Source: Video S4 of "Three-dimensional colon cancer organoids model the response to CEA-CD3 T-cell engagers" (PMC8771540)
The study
The authors grow 3D cultures from colorectal cancer cell lines and surgical specimens, add human T cells, and film them by live confocal microscopy. They test bispecific antibodies that bind CEA on tumour cells and CD3 on T cells, in some cultures with tumour-associated fibroblasts.

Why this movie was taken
It is part of setting up the triple coculture. Organoids from patient 47389 (red dye) are embedded in Matrigel/collagen with fibroblasts from the same tumour (green dye) and preactivated T cells (blue; far-red dye). A probe for active caspase 3, a sign of apoptosis, is also green in related experiments; the legend does not say whether it is present here. Nor does it state a drug treatment, although the related figure sequence used the CEA-CD3 antibody CEA-TCB. The movie opens with a title card, then shows a merged colour view. Methods give 3D stacks every 3 min, 25× objective; this movie's total duration is not stated. Scale bar 50 µm.

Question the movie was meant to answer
How do organoids, fibroblasts and T cells look and behave when cultured together, and where are they relative to each other?

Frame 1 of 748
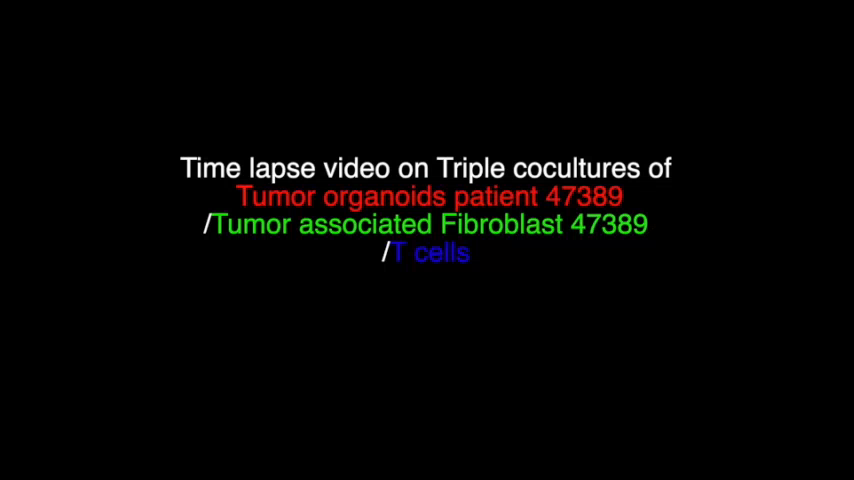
This system rebuilds a piece of one patient's colorectal tumour from three living parts. The tumour organoids are clusters of carcinoma cells held together by epithelial junctions, and in many colorectal cancers such cells carry CEA on their surface. Fibroblasts from the same tumour normally spread through collagen, pull on it, remodel it and secrete cytokines; in other tumours they can either guide T cells or hold them away from the cancer cells. The preactivated T cells are the mobile part: in collagen gels, T cells typically crawl by amoeboid movement at several micrometres per minute, pausing where they find adhesion or antigen. To kill, a T cell must touch its target, form a synapse and release perforin and granzymes, which can activate caspase 3. A CEA-CD3 antibody would force that contact regardless of T-cell receptor specificity, but the legend does not say one was added here.

The experiment asks where the three populations sit in the Matrigel/collagen and whether T cells reach the organoids or stay among the fibroblasts. The opening card only names the populations, with no cells yet in view, so the culture's starting state, including viability, contacts and T-cell infiltration, cannot yet be judged.

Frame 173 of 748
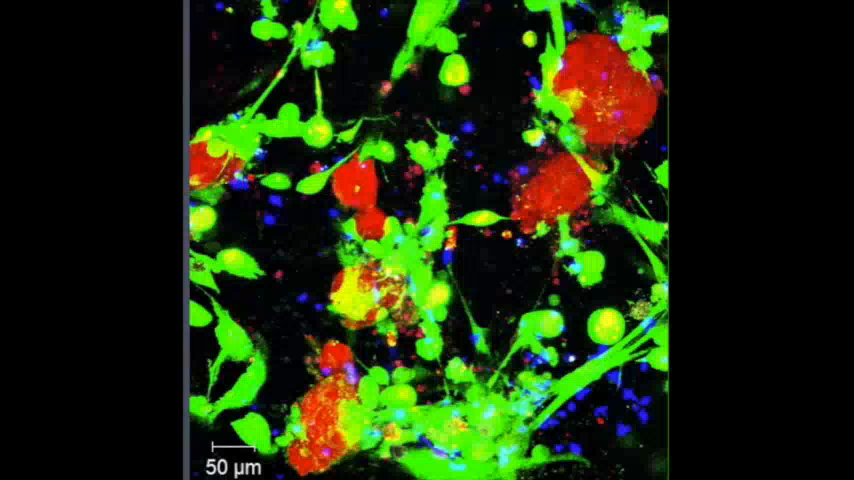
The fibroblasts have already organised this culture into a stroma. Many have spread and joined into cords and a dense mass, sending long thin processes through the gel and lying against most organoids, as cells do when they grip and pull collagen through integrins and actomyosin. Others remain round, either not yet spread or retracting.

The tumour cells sit in compact organoids, the largest about 120 µm across and smooth-edged, which suggests intact junctions. Two organoids closest to fibroblast masses look granular and carry mixed tumour and fibroblast-channel signal. This could be fibroblasts overlying them, dye transfer or, if the probe is present, caspase 3 activity, so it is not proof of killing.

T cells are scattered singly through the matrix, with a group beside a fibroblast bundle and many overlapping the fibroblast masses. Only a few overlap organoids, and a projected stack cannot separate contact from cells lying above or below. This first view cannot show whether fibroblasts retain T cells.

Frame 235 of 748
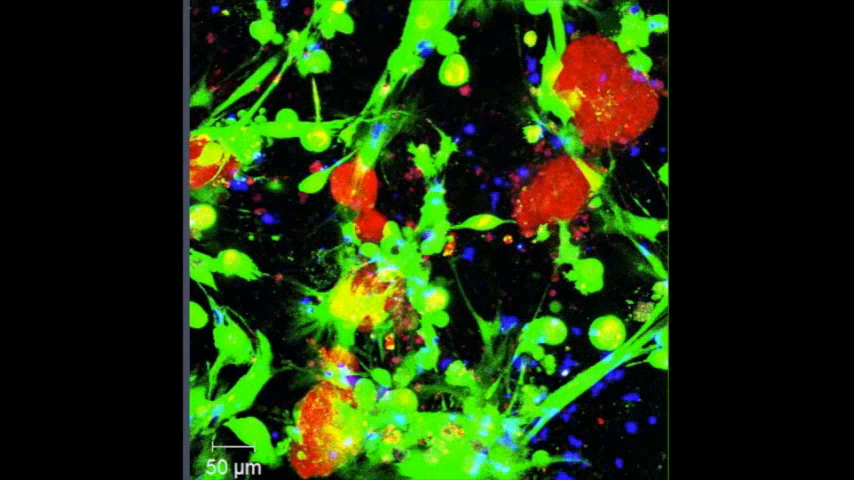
The fibroblasts are extending the stromal network, while the T cells patrol it. A fibroblast already gripping the edge of the upper small organoid lengthens away from it early in the interval and meets a process coming down from the cable above, so organoid and cable become linked; a thin tongue of its signal also spreads across the organoid's face. The rounded cell at its side loses contact and fades, perhaps by shifting in depth. Fan-like protrusions also spread from the dense lower stroma and from the edge of the central mixed-signal organoid, probably driven by actin and anchored to collagen by integrins. The second fan makes an overlying fibroblast a better explanation for much of that organoid's mixed signal, though it does not exclude caspase activity. Many other fibroblasts stay round.

T cells change position and shape between views, which suggests amoeboid crawling. Some lie elongated along fibroblast bundles, possibly guided by them, but others keep moving in open gel. A few shift over the largest organoid, where one T-cell-channel spot stays in place throughout; depth and true infiltration remain unresolved. No organoid visibly breaks up, so contact has not yet become obvious killing.

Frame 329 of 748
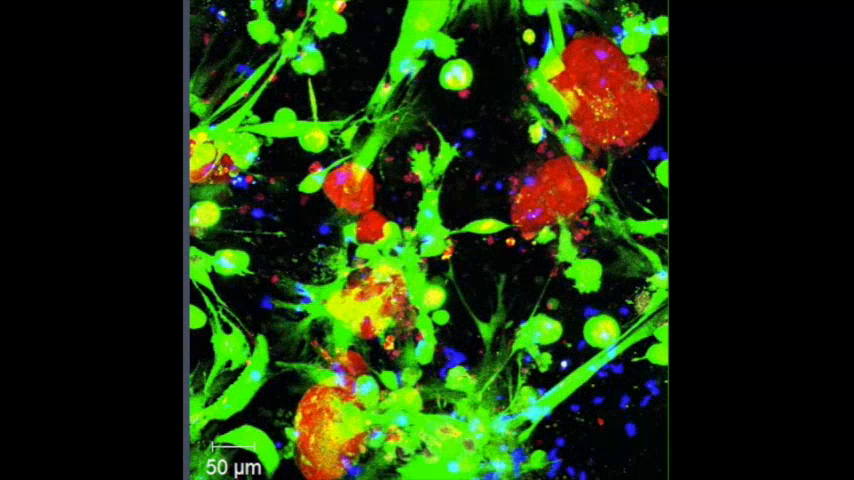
The fibroblasts are reshaping the stroma locally, while its main cables hold their positions. In the lower stroma, a spindle-shaped fibroblast keeps one long process and draws out a second from a short stub; it lengthens and then persists. This is probably actin-driven protrusion stabilised by integrin grip on collagen. The fan beside the central mixed-signal organoid also resolves into longer fingers. At the largest organoid, a branched patch of fibroblast-channel signal appears on the side away from the cable, where a fibroblast clump touches it, and the border there begins to dip; a fibroblast process may be pressing on or into it. The upper small organoid shifts slightly toward an attached fibroblast and becomes more angular, perhaps under traction, though gel drift or organoid motility could contribute.

T cells keep changing neighbours. They appear over fibroblast cables, round fibroblasts and the central fan, yet many still occupy open gel, so the fibroblasts do not hold them all. By the end, T cells overlap the upper small organoid and the organoid below the largest one. These may be visits to the surface or cells at another depth. The larger organoids remain cohesive, so encounters have not produced obvious tumour destruction.

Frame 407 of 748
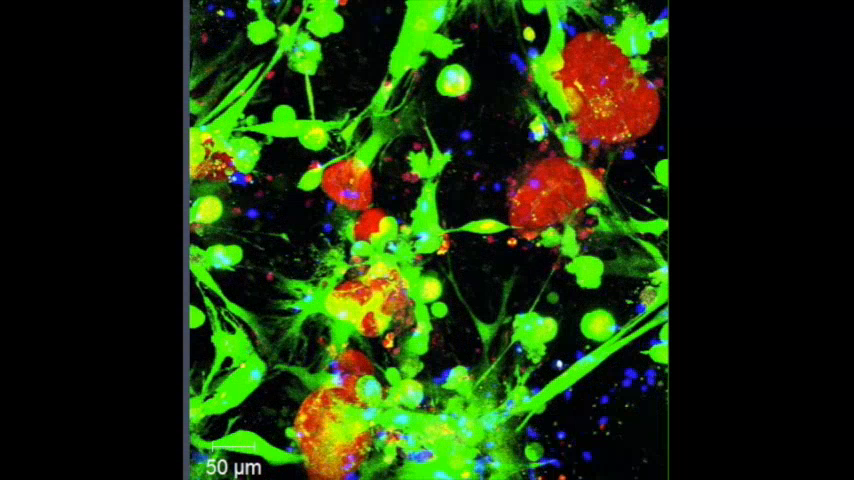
The fibroblasts keep extending and remodelling their attachments. Near the lower mixed-signal organoid, a crescent-shaped fibroblast gradually straightens and extends until its tip reaches the organoid's edge, while a curved neighbour above draws in its free tip. The fan beside the central organoid branches into finer radiating processes, probably exploring and gripping collagen. The long lower cable keeps its line but narrows, and its far end resolves into separate strands, perhaps because its cells are stretching or sliding apart. At the largest organoid, the dip beside the fibroblast clump sharpens into a notch filled by the branched fibroblast-channel signal, which fits local pressure from a fibroblast or an existing boundary between tumour lobes; the rest of its border stays smooth.

T cells divide into movers and lingerers. A cluster above the lower stroma disperses early, and those in open gel keep rearranging. Others remain beside a round fibroblast and a nearby fibroblast clump, where replacement by new arrivals is possible. One T-cell-channel spot on the largest organoid and one on the organoid below it stay almost in place through every view. These may be T cells arrested at the tumour, but dead cells or debris would also stay still, and the projection cannot place them inside. Neither infiltration nor killing is established.

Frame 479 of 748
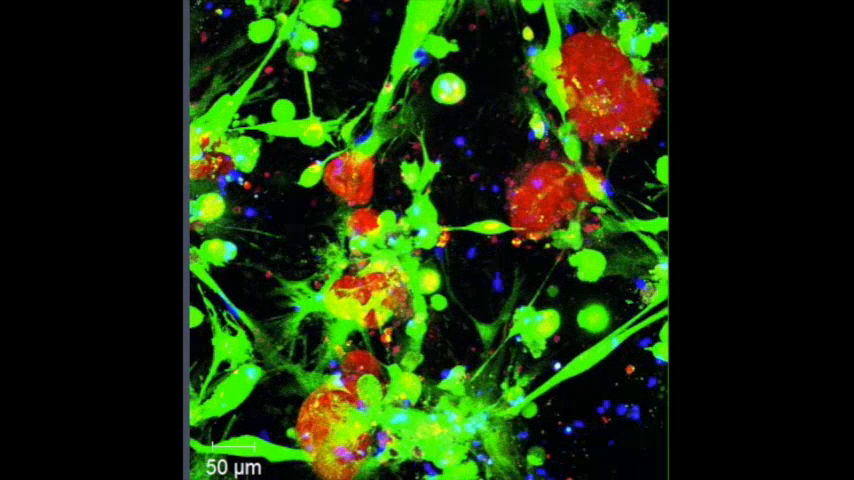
The larger tumour organoids are starting to lose their smooth epithelial borders. From about the middle of the interval, the largest becomes scalloped along its side away from the fibroblast cable. The organoid below it loses its clean edge where the attached fibroblast's forked tip reaches over it, with separate tumour-dye patches there by the end. Also from mid-interval, a second T-cell-channel spot settles over the middle of the largest organoid, and others lie along its lower edge. Early T-cell attack could loosen junctions and make border cells round up, but fibroblast traction or tumour-cell rearrangement could do the same. Both organoids remain largely intact, so killing is still unproven.

The fibroblasts keep adjusting their grip. The long lower cable draws in a short side process early, then tapers to a narrow end while its strands separate further up, probably through contraction and changing adhesions. Between the central fan and the fibroblasts at the culture's far side, fine processes now meet in a web. T cells still roam the open gel; late on, one lies stretched along a fibroblast process at that far side, consistent with contact guidance, while others linger beside the round-cell clump.

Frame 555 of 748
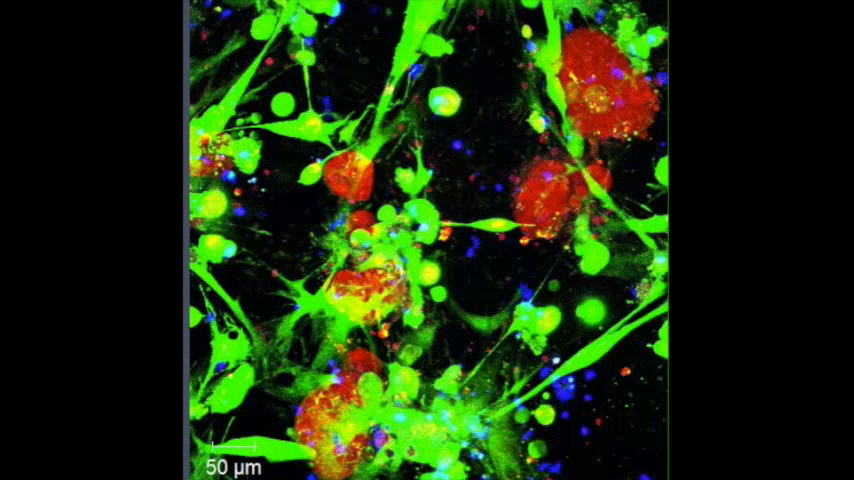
The T cells are gathering as well as patrolling. Beyond the long lower cable, loosely spaced T cells draw together by the middle of the interval, remain clumped while changing shape, then lie beside the cable by the end. In mouse tumours, activated T cells aggregate through LFA-1 and ICAM-1 (PMC6143661), and the same could happen here; since no organoid overlaps this group, tumour antigen is a less likely cause.

The fibroblasts are releasing some attachments and making others. A round cell beside the cable's inner end shifts across its line and separates into open gel, probably after detaching. Nearby, a faint Y-shaped fibroblast loses its third arm and relaxes into a smooth arc, as a cell does when pulled between two remaining anchors.

The organoid below the largest one becomes clearly two-lobed where a fibroblast crosses it, which fits traction or rearrangement. The largest organoid stays scalloped but does not break up. Small beads carrying tumour and fibroblast-channel signal sit along its rough border; they could be shed or dying tumour-cell fragments or fibroblast material, so killing remains unproven.

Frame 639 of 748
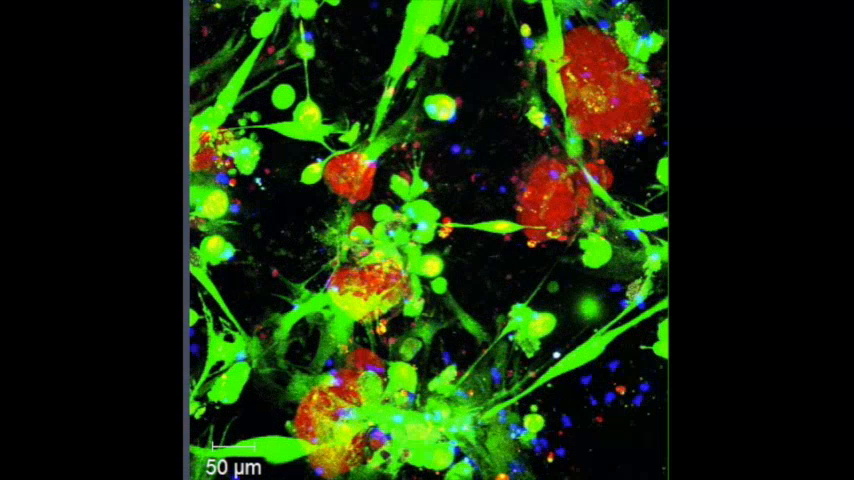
The T cells are breaking up their clump and redistributing. Early on, dense T-cell signal appears across the cable's inner end and then around the nearby round cells; from mid-interval many T cells occupy the open gel beyond the cable, singly or in loose groups. The clumping was therefore reversible, as weak, short-lived adhesions would allow. Some T-cell signal persists beside the round cells, so retention is local.

The fibroblasts are letting go at several sites. The faint arc-shaped cell loses its end near the round-cell clump, draws back and straightens toward the lower stroma, supporting the idea that two anchors held it curved. The cell below the two-lobed organoid withdraws its upper process and becomes compact. From mid-interval, the fan beside the central organoid gives way to a thick curved band, probably through retraction and re-spreading.

At the largest organoid's existing notch, a thin fibroblast-channel line now curves in from the adjoining clump, so a process may be entering a boundary between lobes. Beads gather along its scalloped border, a possible sign of shed or damaged cells, yet the organoid remains cohesive. The tiny organoid below the upper small one shrinks and dims among round fibroblasts, faster than its neighbours fade; it may be dying, covered or sinking. Clear killing is not shown.

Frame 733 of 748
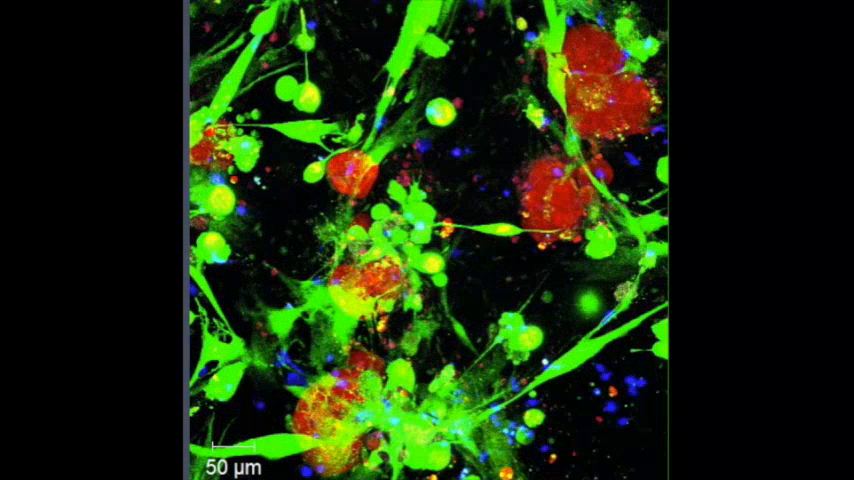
The largest organoid is separating into lobes rather than breaking up. Its notch deepens into a crease as a tapering process from the neighbouring fibroblast clump reaches further in; by the last views a thin fibroblast-channel line runs across to the cable. The long-stationary T-cell spot lies at the crease's cable end and is drawn out along it, while a different, mobile T cell reaches the far end in the final view. The fibroblast may be wedging the lobes apart or following a groove the tumour cells made; the projection cannot show whether either cell is inside. Both lobes remain compact, which argues against widespread killing.

T cells continue to redistribute. From mid-interval, T cells elongate along the fibroblast process beside the long cable, strengthening the case for contact guidance, while others gather near the lower mixed-signal organoid. Those beyond the cable keep forming and loosening small groups.

The fibroblasts still remodel: the curved band beside the central organoid draws into shorter lobes, and the formerly arc-shaped cell of the lower stroma narrows into a spindle. The upper small organoid keeps its size and outline, so whatever pulls on it is roughly balanced.

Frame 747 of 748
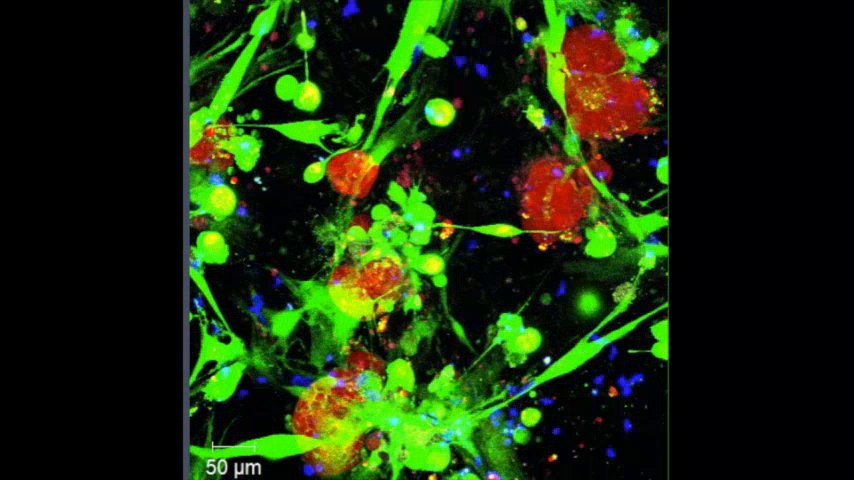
The T cells are moving through a stroma that stays almost fixed over this short interval, which shows how much faster they crawl than fibroblasts remodel. The T cell stretched along the process beside the long cable advances to the fork, shortens there, then overlaps the cable itself. This fits contact guidance, with the fork probably forcing it to repolarise. Beyond the cable, neighbours loosen, bunch tightly by mid-interval and spread again, so their adhesions remain brief. Near the lower mixed-signal organoid, one elongated T cell runs up a thin strand to the fibroblast lobes beside the central organoid, covering about 40 µm in two successive image stacks, while a wedge-shaped neighbour stays pressed near the organoid's edge.

At the largest organoid, the mobile T cell leaves the far end of the crease and passes over the upper lobe, but the drawn-out T-cell streak at the cable end remains with the groove and its fibroblast-channel line. One T cell was therefore visiting, while the other signal is resident, whether an arrested cell or remains. T-cell signal also clears from the upper small organoid, which stays whole. The movie ends with mixed, mobile populations and cohesive larger organoids; visits are evident, but true infiltration and killing are not established.

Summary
A patient's carcinoma organoids, matching fibroblasts and preactivated T cells share one gel, and each moves on its own scale. Times are frame numbers; the movie holds 240 distinct image stacks, about 12 h if all were taken at the stated 3 min.

The fibroblasts form a slow, anchored stroma. Cables and dense masses already touch most organoids by 173. Processes and fans grow through 235–407, probably by actin protrusion and integrin grip, then several attachments retract or re-form by 555–747, while the main cables persist.

Most T cells are much faster. Tracked movers average about 1.5 µm/min at that interval, an underestimate because the fastest are lost. They crawl through open gel and along fibroblasts, visit organoids, and beyond the long cable clump and disperse repeatedly (479–747).

The larger organoids change shape without breaking up. The largest is notched beside a fibroblast clump by 329–407, scalloped from about 461, and creased into two lobes by 711–747. The one below it becomes two-lobed by 555, where a fibroblast crosses it. Traction or tumour-cell rearrangement would explain this; the movie does not establish T-cell killing.

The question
The movie answers the question partly. It clearly shows coexistence and contrasting behaviour: cohesive organoids, fibroblasts bound into a network against them, and T cells roaming between (235, 479, 639, 747). T cells occur along cables, beside round fibroblasts, in open gel and over organoids, so fibroblasts neither exclude nor hold them all. Contact guidance is best supported at 683–747. A few T-cell-channel spots stay on the larger organoids, two for the whole movie; they may be arrested T cells, dead cells or debris.

Depth remains unresolved: overlap in a projection cannot separate infiltration from T cells above or below an organoid. The title card lists no caspase probe or antibody, whereas the card of the treated triple coculture lists both, so mixed signal is probably overlying fibroblasts or dye transfer. In a companion movie of this patient's organoids without fibroblasts, the control-antibody example kept a smooth border over about 11 h, while the CEA-TCB example was ragged and caspase-positive. The scalloping here lies between these single examples. Without matched controls, the movie cannot show what the antibody or fibroblasts do to T-cell access or killing.

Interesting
1. The largest organoid folds where a fibroblast-channel process grows in from the notch (285–747), and a T-cell spot present since 173 is drawn out along the groove. A process may be wedging the lobes apart, or following a boundary the tumour cells made. The crease is clear; its cause is uncertain. Cutting the process by laser, inhibiting myosin and reconstructing the stack in depth would test this.

2. The tiny organoid touching the upper small one until about 407 is separate by 431–479, then dims gradually, losing about half its dye signal between 533 and 693 while the largest loses about 5%. Fibroblasts may have covered or displaced it, or its cells may have died. The loss of visible signal is fairly certain; death is a guess. Depth sections with a spectrally separate death marker would distinguish these.

3. The column of fibroblasts beside it, elongated at 235, becomes a cluster of rounded cells by 639. They could be detaching, stressed or attacked by T cells. Rounding is moderately certain; its cause is unknown. Cultures without T cells, with a viability dye and adhesion imaging, would test it.

